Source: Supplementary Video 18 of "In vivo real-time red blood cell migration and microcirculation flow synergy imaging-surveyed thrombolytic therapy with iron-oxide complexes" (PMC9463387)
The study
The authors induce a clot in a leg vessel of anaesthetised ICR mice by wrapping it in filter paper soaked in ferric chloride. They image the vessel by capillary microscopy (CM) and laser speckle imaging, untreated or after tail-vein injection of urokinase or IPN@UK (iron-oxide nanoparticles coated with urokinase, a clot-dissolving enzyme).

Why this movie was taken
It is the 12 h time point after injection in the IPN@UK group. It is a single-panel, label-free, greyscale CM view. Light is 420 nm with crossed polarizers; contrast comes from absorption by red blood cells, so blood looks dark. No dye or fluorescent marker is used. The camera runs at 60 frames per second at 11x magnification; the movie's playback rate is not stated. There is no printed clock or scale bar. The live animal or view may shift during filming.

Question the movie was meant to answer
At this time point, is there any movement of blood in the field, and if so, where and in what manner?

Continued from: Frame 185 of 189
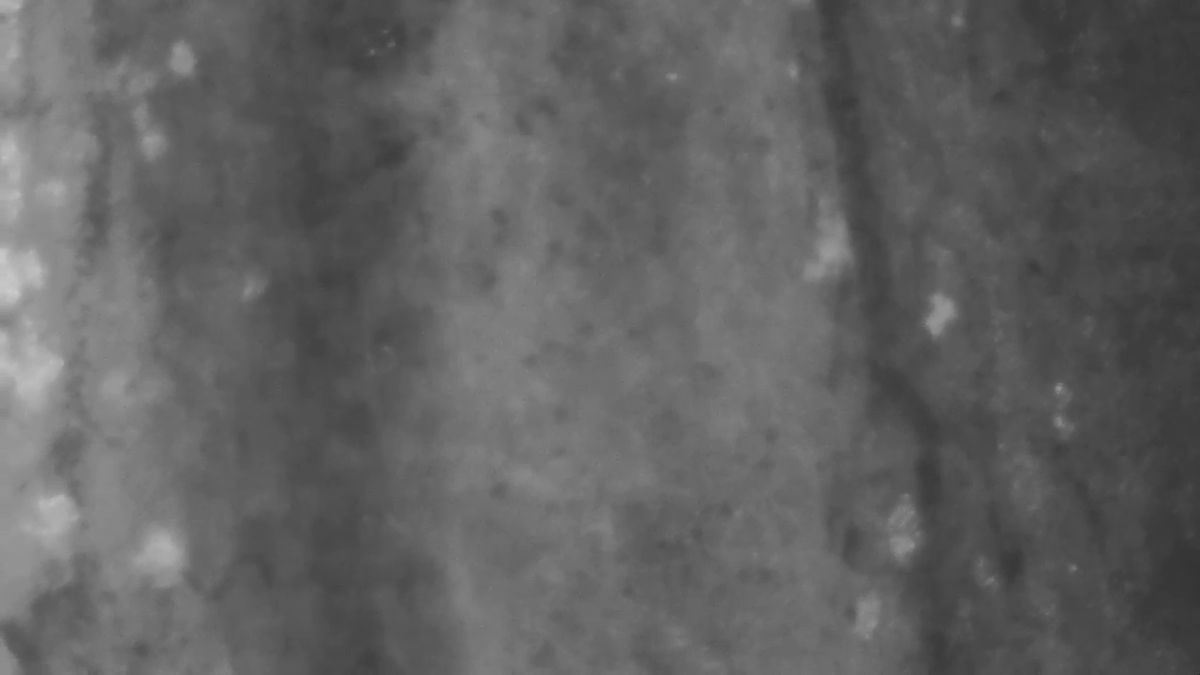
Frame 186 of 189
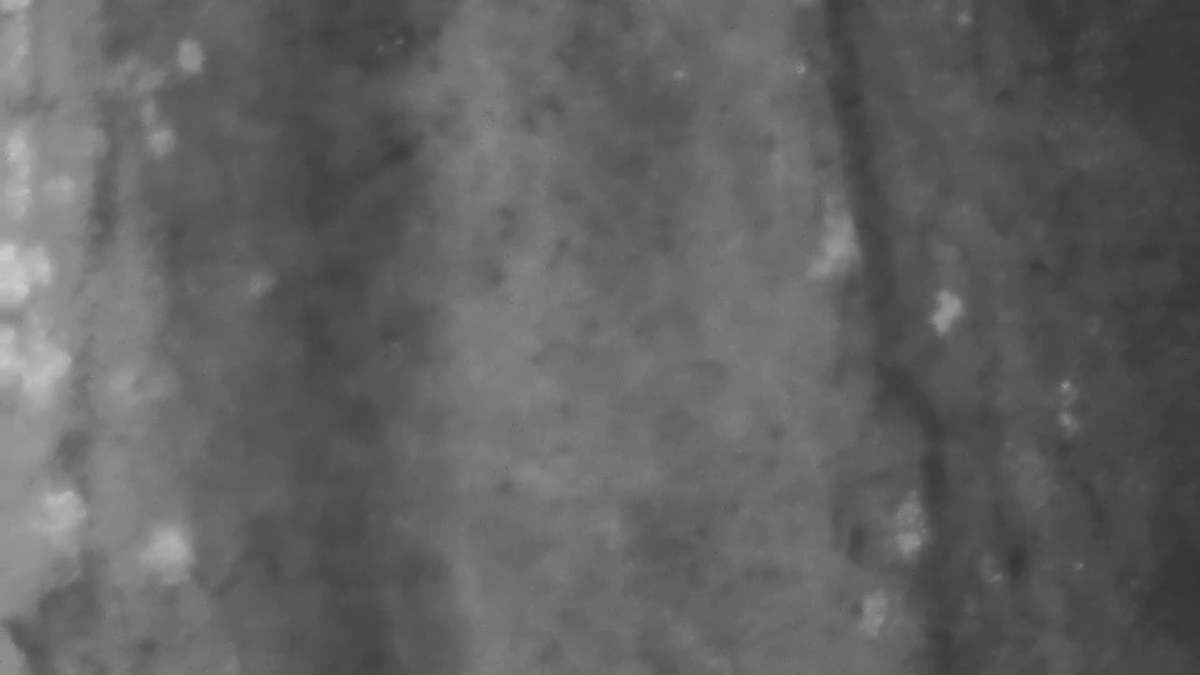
The leg continues the step toward the thin-vessel side that began in the last few frames, with a smaller shift along the vessel axis, so tissue movement rather than circulation accounts for this single-frame change. Flecks over and beyond the broad vessel move slightly farther than those beyond the thin one. This revives the weak hint of tilt or stretch that my last note set aside, and would suit a breath or muscle twitch better than pure stage drift, but the difference is close to what can be measured.

The broad vessel's wider bands, the oblique dark spot at its margin and the dark patches along its far side all travel with their neighbouring flecks, as fixed clot, pigment or tissue would. The flecks over it soften, probably from movement during the exposure. The slow stream at the near margin advances too little per frame to be separated from this step.

The thin vessel stays filled through its bend, with no advancing gap. One moving frame cannot test its flow.

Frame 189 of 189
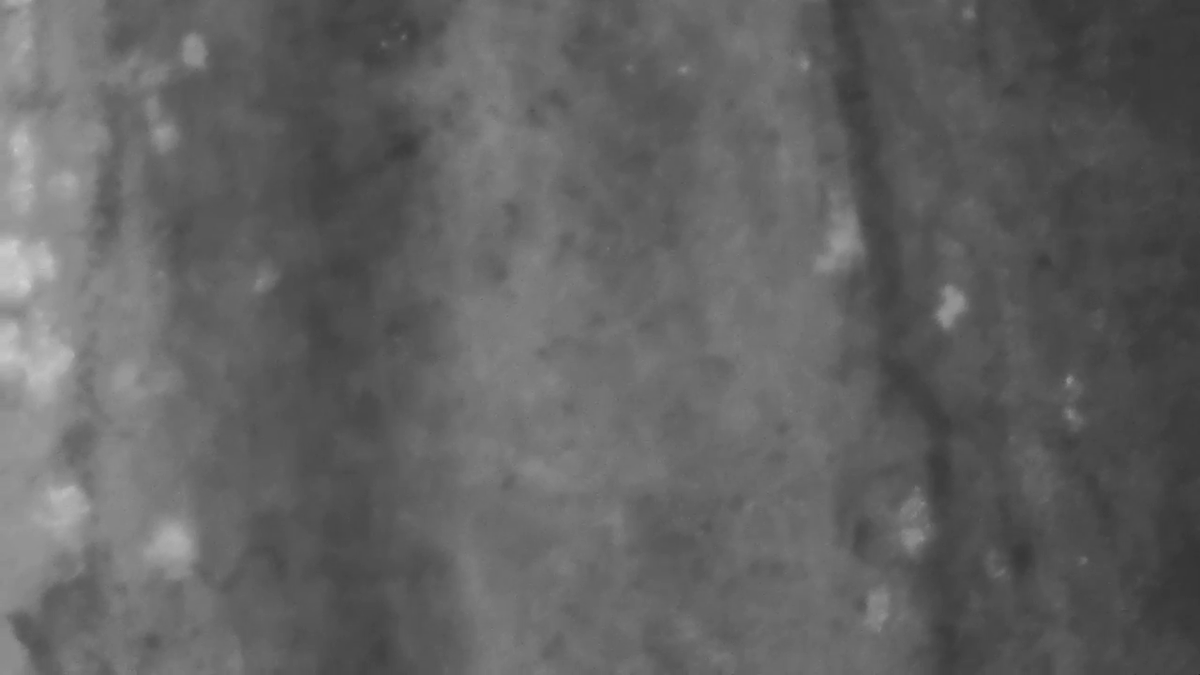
The leg continues its small oblique move to the end of the movie, toward the thin-vessel side and along the vessel axis, so tissue or stage motion again accounts for most of the change. Flecks beyond both vessels shift almost equally, so the tilt or stretch revived in my last note gains no support.

The oblique dark spot at the broad vessel's margin travels with these flecks, as a deposit or clump held at the wall would. Three moving frames are too few to separate the slow stream beside it from the tissue. The broad vessel keeps its wider bands, and the thin vessel stays filled through its bend, with no gap or cluster advancing.

Across the movie, then, two motions are present: large shifts of the whole leg, and a slow, patchy stream of blood along the broad vessel's near margin, always toward the hooked segment and slowing before it. So some blood is moving 12 h after IPN@UK. Whether this is recovering flow, a remnant beside partial clot or a small vessel along the margin is not shown, and neither is the treatment's share in it. The thin vessel could hold stagnant blood or carry fast, uniform blood.

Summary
Heart-driven pressure should carry red cells through this leg's vessels; their haemoglobin absorbs 420 nm light. Ferric chloride injury plugs a vessel with platelets, fibrin and red cells, and urokinase makes plasmin that cuts fibrin. Here, 12 h after IPN@UK, the leg shows a broad dark band, probably a large vessel, and a thin, continuously filled vessel.

Two motions overlap. The larger is the leg's own: it slid and jerked in frames 1 to about 35, lay nearly still until about 88 apart from small sideways steps, slid again to about 120, rested until about 153, then moved in bursts to 189. If all camera frames are kept, this spans about 3.2 s. The displacement was largely one-way, with only small reversals.

The smaller is blood. Measured against the tissue, dark patches crept along the broad vessel's near margin toward the hooked segment in every rest from about frame 31. They slowed where pale tissue juts into the band, near a compact dark spot that stayed in place. The wider bands deeper in the vessel kept their pattern, and the thin vessel showed no moving cluster or gap.

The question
Yes, some blood moves. It moves along the near margin of the broad vessel, below the hooked segment, as a slow, patchy, one-way stream. The clearest views are frames 31–51, 54–98, 113–153 and 166–185. In the lower stretch the patches covered one thin-vessel width in about five frames at first and about ten in frames 113–153; near the pale projection they needed 20 to 30. They moved about half as fast at the edge as slightly farther in, and not at all in the tissue outside, as expected beside a vessel wall. Jerks such as frames 13–16, 109–112 and 153–155 hide the stream.

No movement was found in the thin vessel, where slow, clumpy flow would have shown; fast, uniform flow could go unseen. Most of the broad band also shows no clear movement, perhaps because overlying tissue or even blood hides it. Full reperfusion is not shown, nor is the treatment's share in this flow.

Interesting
1. The stream slows severalfold as it nears the pale projection, beside a fixed spot that grew darker between about frames 60 and 113. Red cells may be packing behind residual clot or a bulge in the wall. The slowing is certain and the cause is a guess. Labelled anti-fibrin and anti-platelet antibodies, then histology, would test it.

2. The moving strip could be the wall layer of the broad vessel or a slender vessel along its edge. The faster motion farther in fits the first, with moderate confidence. Intravenous fluorescent dextran with depth sectioning would separate them, and show whether the core flows faster and whether the curved outline beside the thin vessel's bend is a branch.

3. The leg moves in uneven steps and does not return to its starting place, which suits settling muscle or stage drift better than regular breathing. Confidence is low. Recording breathing and muscle activity, with a marker fixed to the stage, would separate the causes.

